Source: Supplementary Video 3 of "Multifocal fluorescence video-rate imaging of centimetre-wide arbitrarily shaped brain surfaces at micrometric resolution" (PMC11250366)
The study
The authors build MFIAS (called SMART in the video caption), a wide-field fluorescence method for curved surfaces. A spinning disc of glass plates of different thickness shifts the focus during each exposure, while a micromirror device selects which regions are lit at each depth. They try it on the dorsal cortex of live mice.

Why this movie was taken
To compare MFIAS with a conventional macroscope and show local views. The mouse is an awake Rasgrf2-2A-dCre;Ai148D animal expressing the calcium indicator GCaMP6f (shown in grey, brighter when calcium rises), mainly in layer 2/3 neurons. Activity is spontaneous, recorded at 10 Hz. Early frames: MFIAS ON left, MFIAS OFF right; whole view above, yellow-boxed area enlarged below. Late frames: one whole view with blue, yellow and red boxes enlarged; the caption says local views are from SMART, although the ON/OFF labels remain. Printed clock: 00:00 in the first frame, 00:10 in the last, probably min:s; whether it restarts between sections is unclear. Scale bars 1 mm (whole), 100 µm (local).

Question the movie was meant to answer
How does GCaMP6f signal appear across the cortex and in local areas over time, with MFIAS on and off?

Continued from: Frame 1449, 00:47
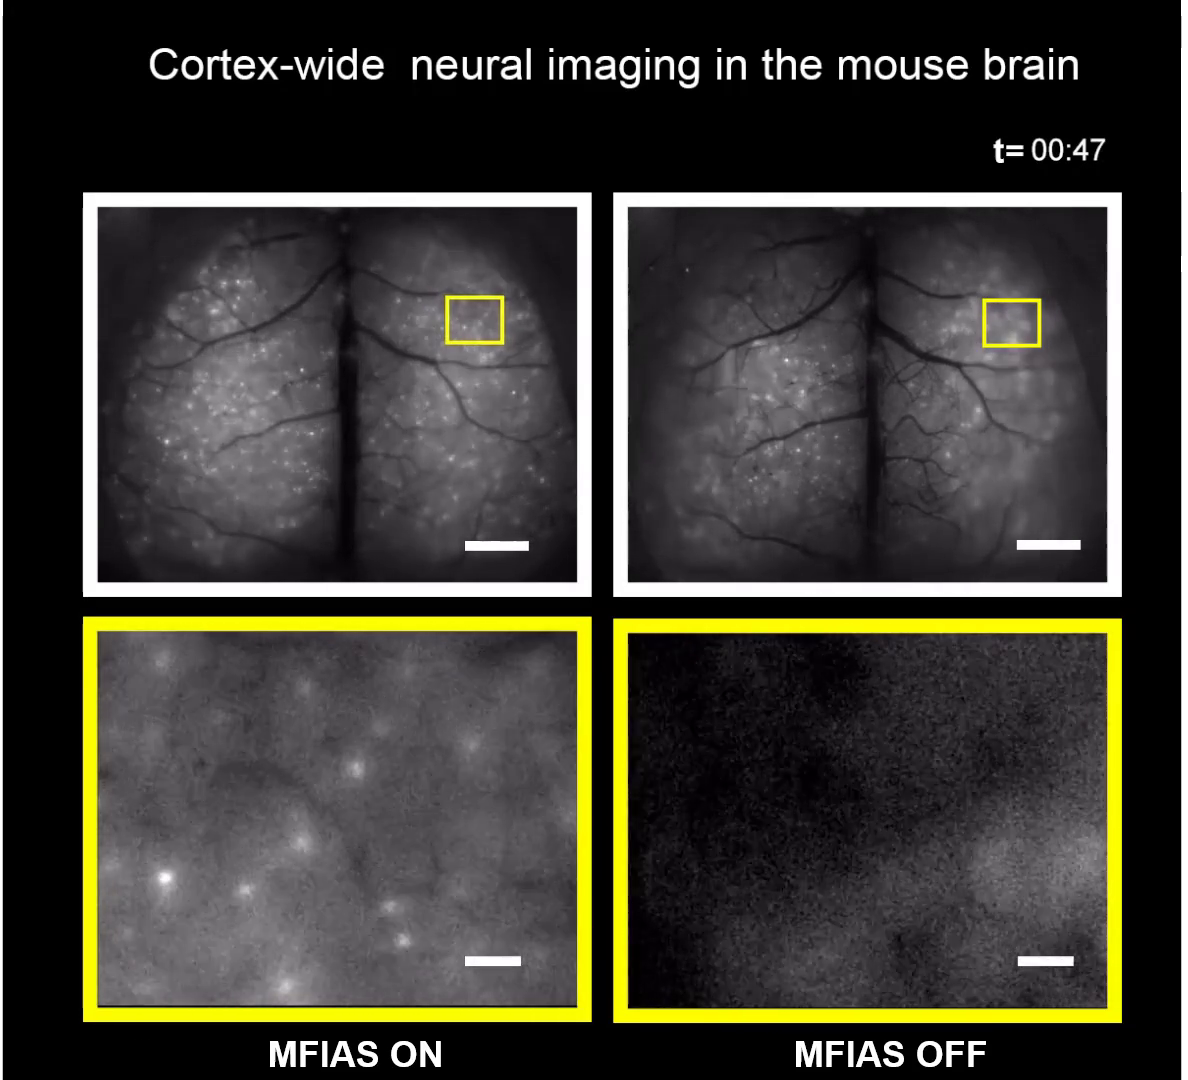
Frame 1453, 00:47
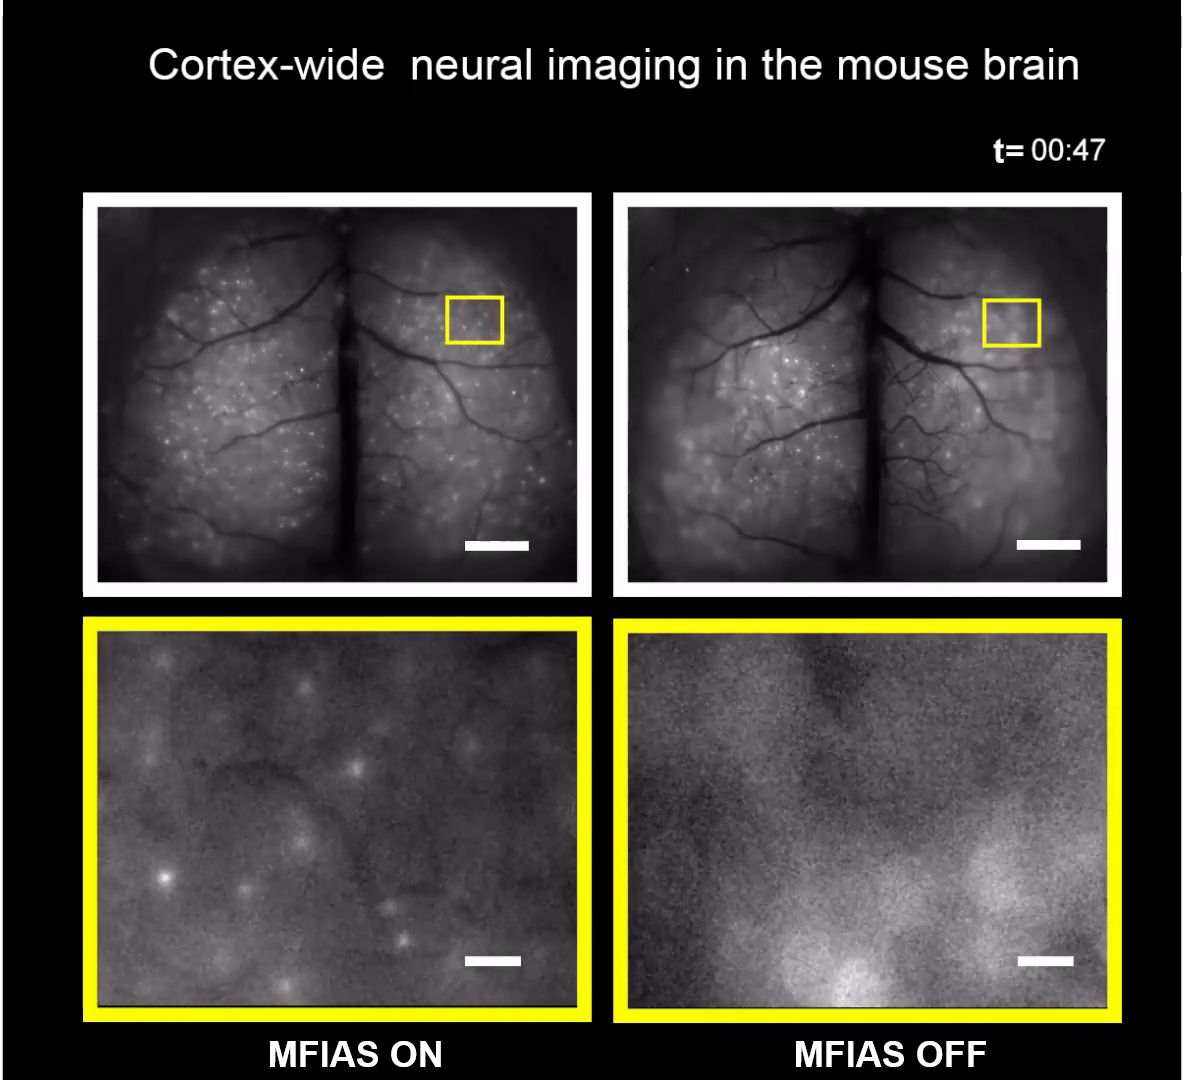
Layer 2/3 under MFIAS OFF enters a surge abruptly, and GCaMP6f signal now rises through almost the whole enlarged area instead of its medial and posterior margins alone. It also rises in lateral and posterior cortex of both hemispheres, while an already active cluster near the midline, in the same hemisphere as the enlarged area, brightens further. Within the enlarged area the rise is uneven: overlapping patches form along the posterior side, with a bright core at the edge. These are probably several defocused neurons firing over active neuropil. In the same tenth of a second the midline sinus widens from about 280 to 410 µm and darkens. More blood would lower fluorescence, so lost absorption does not explain the brightening, but brain movement shifting the focus may add to it, as at 00:18.

Under MFIAS ON, the surge keeps waning. The diffuse glow falls and one lateral neuron nearly disappears, while the bright medial neuron dims only slightly and a central neuron stays clear. Persistent firing or slower calcium clearance could keep these cells bright after the shared drive fades.

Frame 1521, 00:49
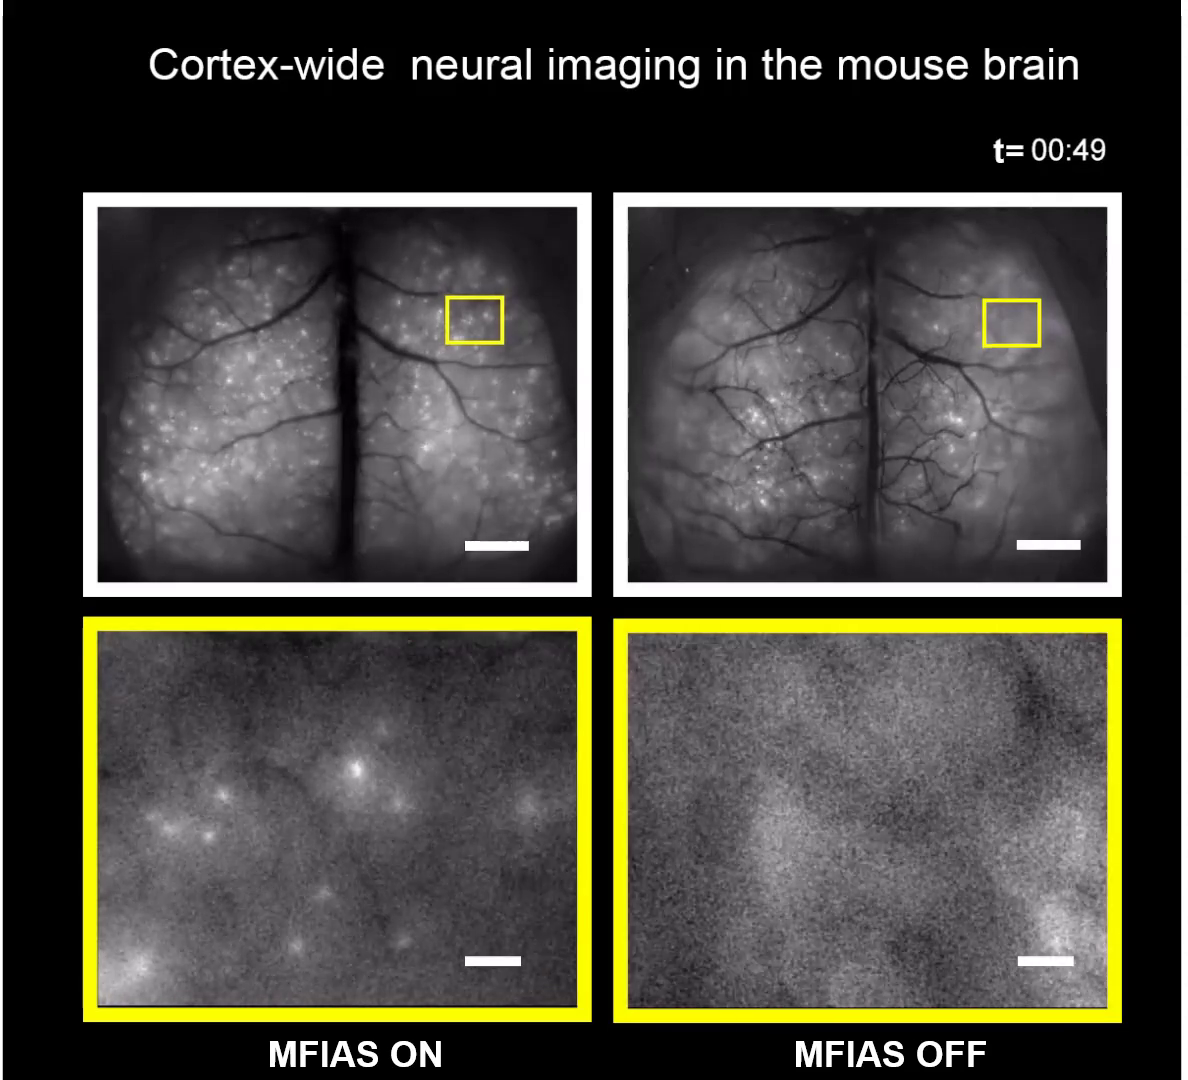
Layer 2/3 under MFIAS OFF reaches the peak of its surge at 00:48, when several defocused neurons in the enlarged area brighten together over active neuropil. They then separate: the central one fades within about a second, while those at the medial and posterior edges last into 00:49. A broader medial patch flares as the rest dim, so recruitment continues while shared drive probably wanes. Lateral cortex of both hemispheres rises about half a second before medial cortex.

Lateral GCaMP6f rises while the midline sinus is still about 440 µm wide and dark; during 00:48 the sinus then collapses within a few tenths of a second, its bright strip appears, and medial cortex brightens. It stays narrow as the glow falls, so narrowing did not start this surge. A movement or pressure change accompanying arousal may follow it. Fine vessels and medial cells also sharpen by 00:49, suggesting brain displacement, which may contribute to the apparent medial activity.

Under MFIAS ON, a medial group lights late in 00:48, then both hemispheres brighten at 00:49. A central neuron bright at 00:47 nearly vanishes, then returns strongly, probably firing a second burst as the medial cells fade.

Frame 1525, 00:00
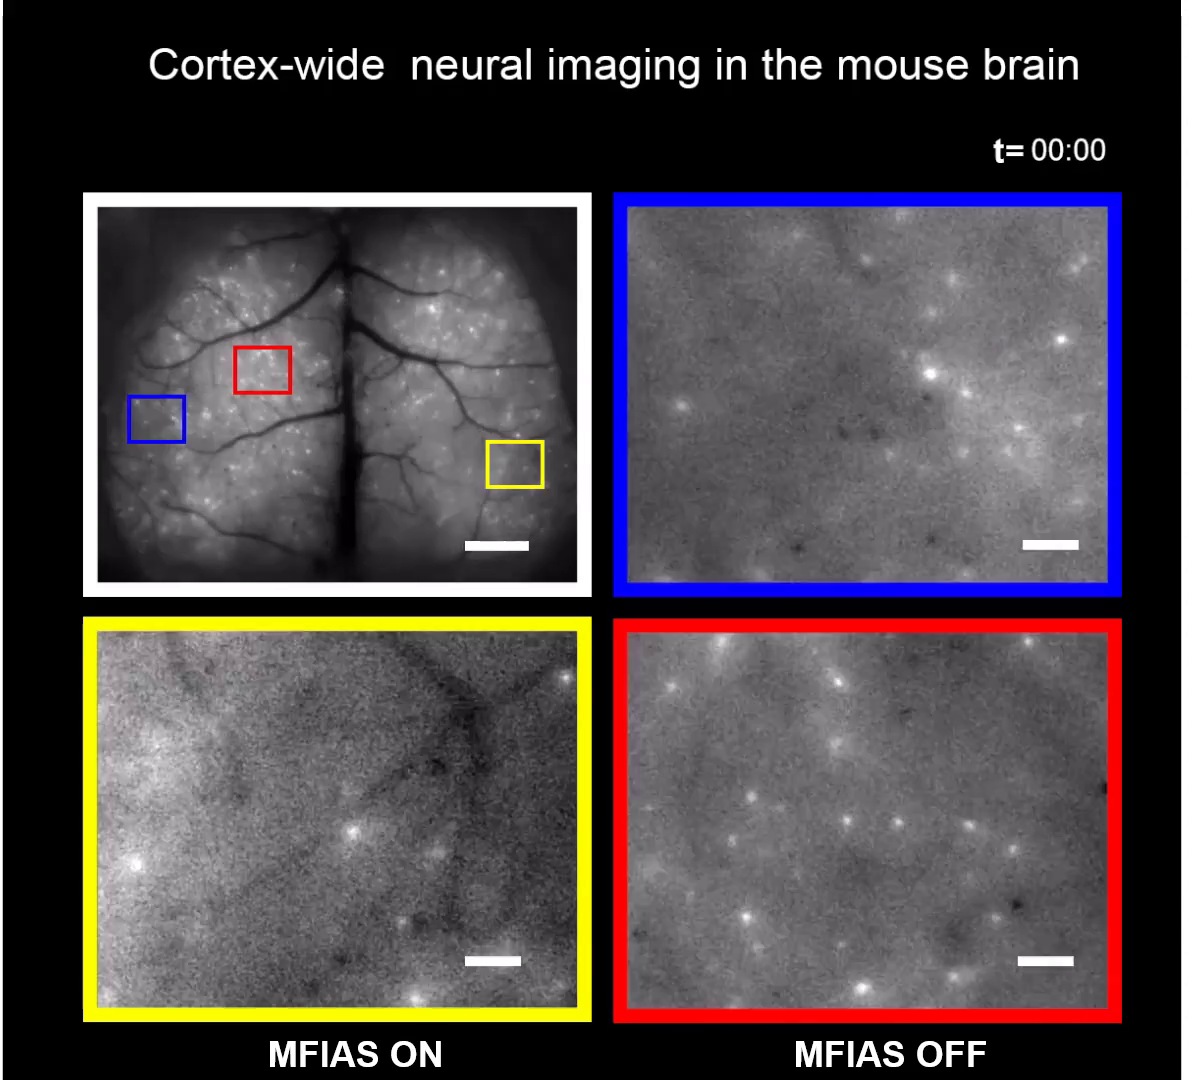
Layer 2/3 is now shown at three separate sites in one dorsal cortex. The clock has restarted and the view has switched: the whole-field pattern is the opening of the MFIAS ON recording again, so the drop from the 00:49 surge is not a physiological event, and the OFF label no longer applies.

Compact sources, probably neuronal somata, stand out at every site, but in different arrangements. In the more medial area, roughly a dozen are spread through fairly even neuropil. In the lateral area of the same hemisphere, most sit toward the midline within a stronger glow, which could mean a locally active group or simply denser expression. This area covers nearly the same tissue as the earlier MFIAS OFF enlargement, where neurons spread into discs about 100 µm wide; in focus, single cells there separate. In the opposite posterolateral area, a few cells shine beside a branching vessel, whose blood probably absorbs some of the fluorescence. Small dark spots in the tissue are perhaps penetrating vessels seen end-on.

One frame cannot separate firing from baseline brightness; turnover at each site will show whether these regions are recruited together or independently.

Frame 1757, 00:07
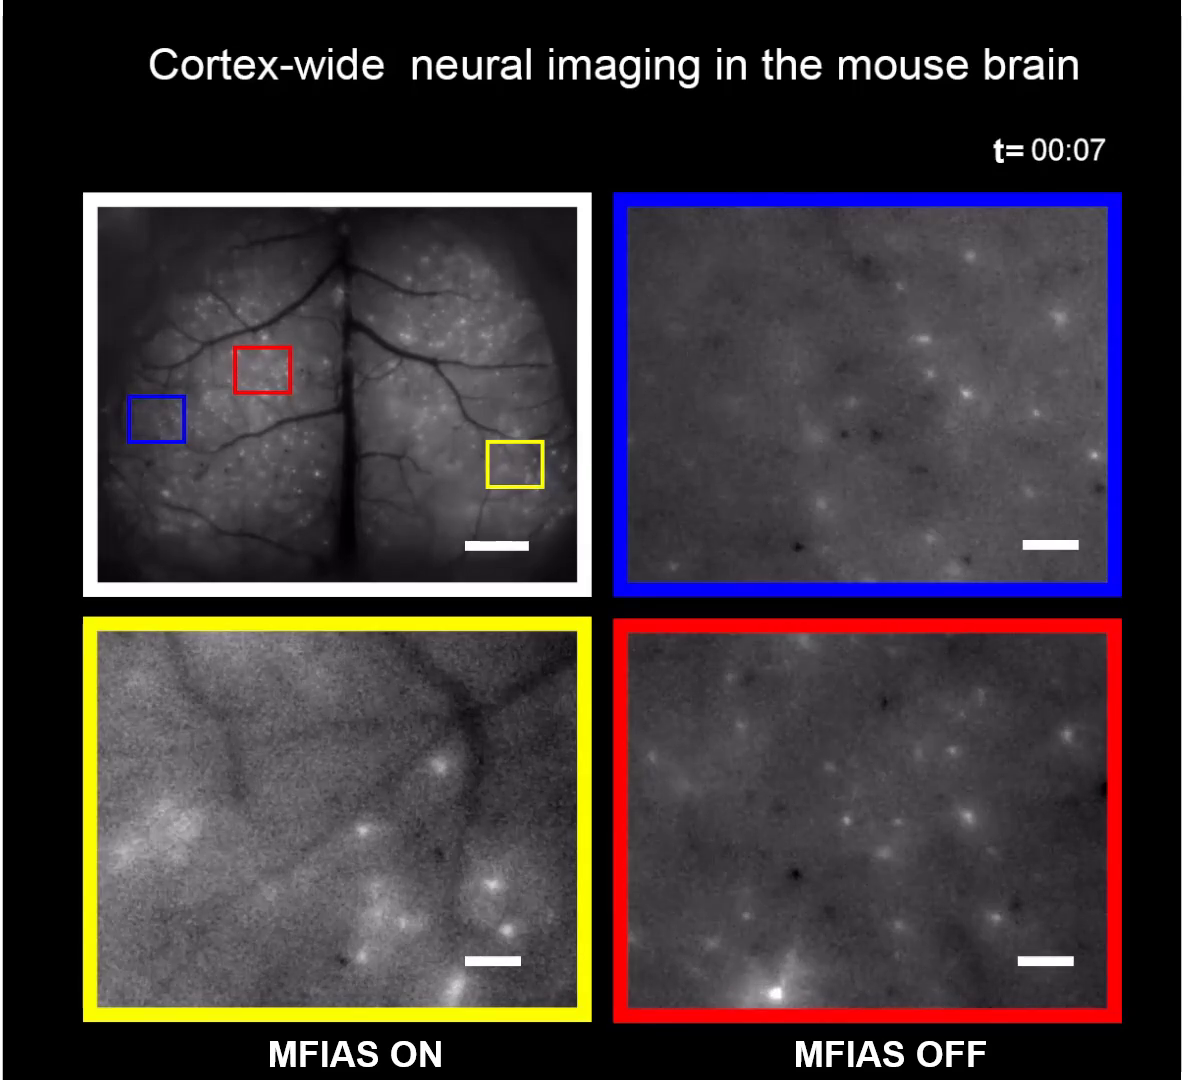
Layer 2/3 neurons at the three sites rise and fall largely together, with different strengths and small delays, while single cells keep their own timing. In this repeat of the opening MFIAS ON activity, all three areas dim through 00:01, then brighten in one surge from 00:02 into 00:03, strongest in the posterolateral area. The lateral area's midline-side glow changes with these swings, so it was mostly activity rather than denser expression. In the second surge, the medial area leads, with many cells bright over raised neuropil in the middle of 00:05. The lateral area rises a fraction of a second later. It peaks with the posterolateral area at 00:06, when a close group lights beside the branching vessel. Shared drive that reaches areas in varying order is a likely cause. By 00:07 that group has dimmed unevenly as calcium is cleared, and other cells posterior to it are lit.

Neurons also keep private timing. A single lateral neuron flashes at 00:02, one central medial cell flares at 00:03 and again at 00:06, and a posterior one dominates at 00:07 as the surrounding glow falls. Some dark spots in this area appear or vanish over seconds while cells stay fixed, so not all are penetrating vessels.

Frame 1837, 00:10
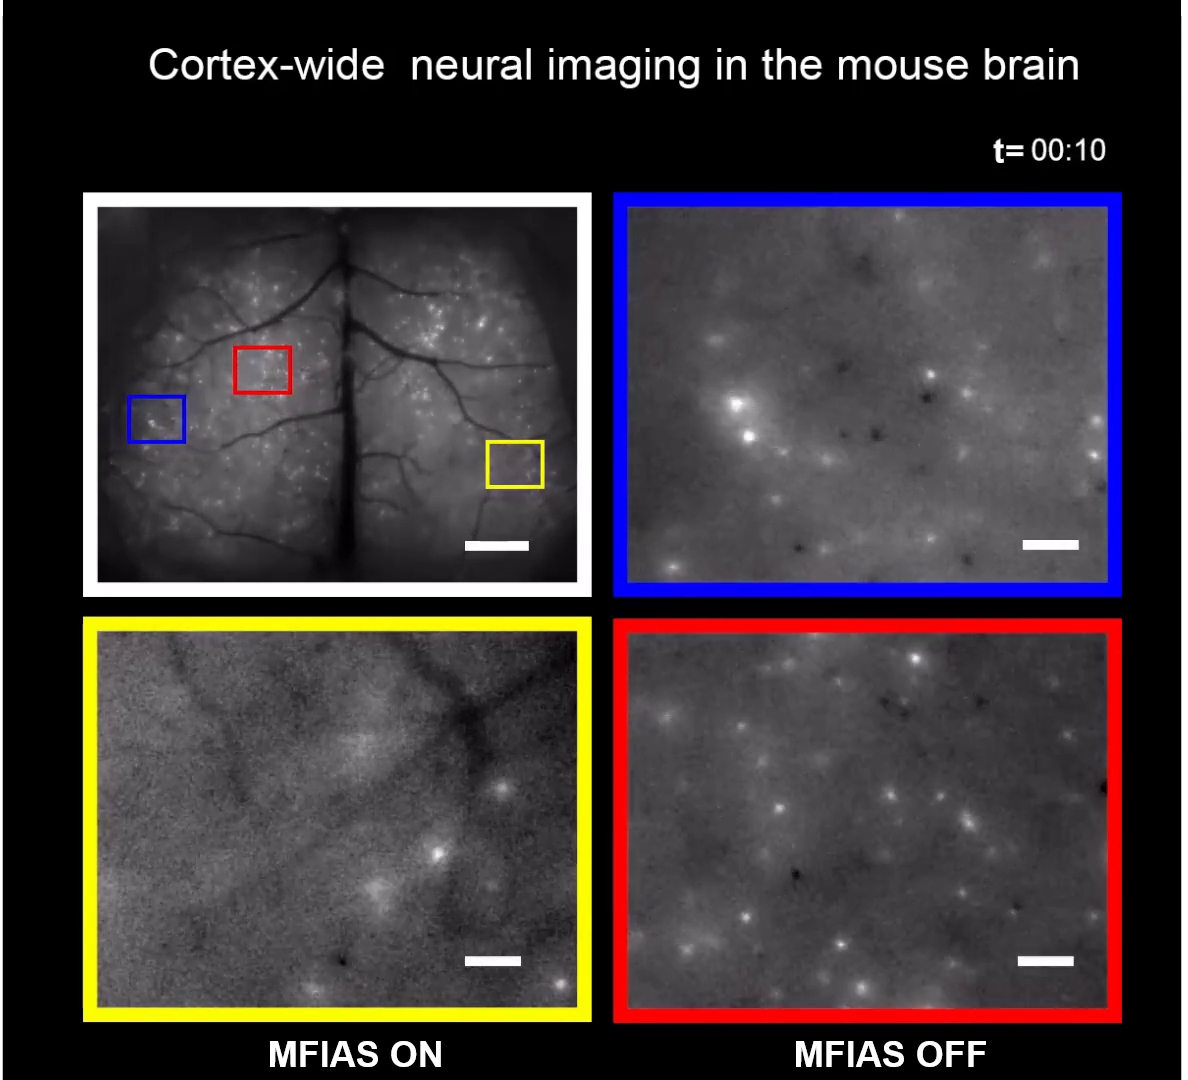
Layer 2/3 passes from a lull into a brief surge that the three sites join within a few tenths of a second, the same rise seen under MFIAS ON at 00:09. By late 00:08 the vessel-side group in the opposite posterolateral area has faded, and only scattered cells remain lit elsewhere. GCaMP6f then rises across both hemispheres through 00:09. The medial area leads: posterior and central cells light first, late in 00:08, then more neurons join over raised neuropil, probably because shared drive recruits cells that also excite one another. The lateral and posterolateral areas peak just after it. By 00:10 the medial glow has fallen, though many cells stay visible as calcium clears.

Cell timing remains private within the surge. A lateral neuron flashes late in 00:08, dims through 00:09, then brightens again at 00:10 with its neighbour, probably a second burst. In the posterolateral area, one neuron beside the vessel peaks, then a softer patch, then another neuron.

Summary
Layer 2/3 of this awake mouse's dorsal cortex works on two scales at once. Individual neurons fire in sparse, changing sets: calcium enters as they spike, GCaMP6f brightens, and the signal falls as calcium is cleared. Under MFIAS ON, for example, the box is nearly dark as 00:30 begins, holds a strong medial group at 00:39 and shows another set at 00:47. Some cells return within seconds.

Broad waves also raise fluorescence across both hemispheres together, about every two to three seconds in each recording. The strongest include OFF at 00:08, 00:19, 00:29, 00:33, 00:38 and 00:48, and ON at 00:03, 00:20, 00:23 to 00:26, 00:46 and 00:49. Shared arousal- or movement-related input is the probable cause, but behaviour was not shown. Within waves, cells still peak at different times. The closing three-site section repeats the first ten seconds of the MFIAS ON recording; its sites rise together at 00:02 to 00:03, 00:05 to 00:06 and 00:09, with small delays. Brain movement and blood absorption probably shape some of the diffuse signal.

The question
The movie answers it partly. With MFIAS ON, GCaMP6f appears as compact, changing spots about 20 to 45 µm wide, probably single somata, over weaker glow in medial and lateral cortex. With MFIAS OFF, medial neurons can still look sharp, but laterally activity appears as discs or rings about 70 to 115 µm wide or as merged patches, so individual cells are harder to separate. Timing still shows.

The two early enlargements do not show matching tissue: the OFF one follows lateral cortex of the opposite hemisphere, not its drawn box. The fair comparison is with the lateral area of the closing section, which covers nearly the same place. The two recordings are not simultaneous, since hemispheres within each agree closely but the recordings do not. The closing section is not an independent repeat, and without traces or a reference method single-cell identity cannot be measured.

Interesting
1. Neurons keep private timing within broad surges; at OFF 00:36 to 00:38, cells peak in sequence. Local circuits may gate a shared drive. In two-photon recordings, neighbouring neurons also differ widely in their link to movement and arousal [PMC11136495]. I am moderately confident, because defocus mixes cells. Two-photon imaging with pupil and locomotion tracking could test it here.

2. The midline sinus changes width abruptly, often with surges but in both directions. It narrows and shows a bright strip at OFF 00:08, 00:37 and 00:48 and ON 00:23 to 00:26, yet widens as the cortex brightens at OFF 00:18, 00:41 and 00:47. In other mice, most dural vessels constrict during locomotion [PMC4181491] and blood content of veins draining to the sinus falls at its onset [PMC11931294], so movement is a plausible cause; brain displacement may explain the widenings. The change is clear; its cause is not. Vessel labelling, a calcium-insensitive fluorophore and movement recording would separate these causes.

3. Surges do not always start in the same place. Medial cortex leads lateral cortex by nearly a second at OFF 00:44 to 00:45, and by less at ON 00:09, but lateral cortex leads at OFF 00:47 to 00:48, and most surges are nearly simultaneous. Activity may travel through corticocortical or thalamic pathways, although the lateral-first rise came with brain movement. My confidence is low. Lag analysis over many surges, then silencing medial cortex, could test it.

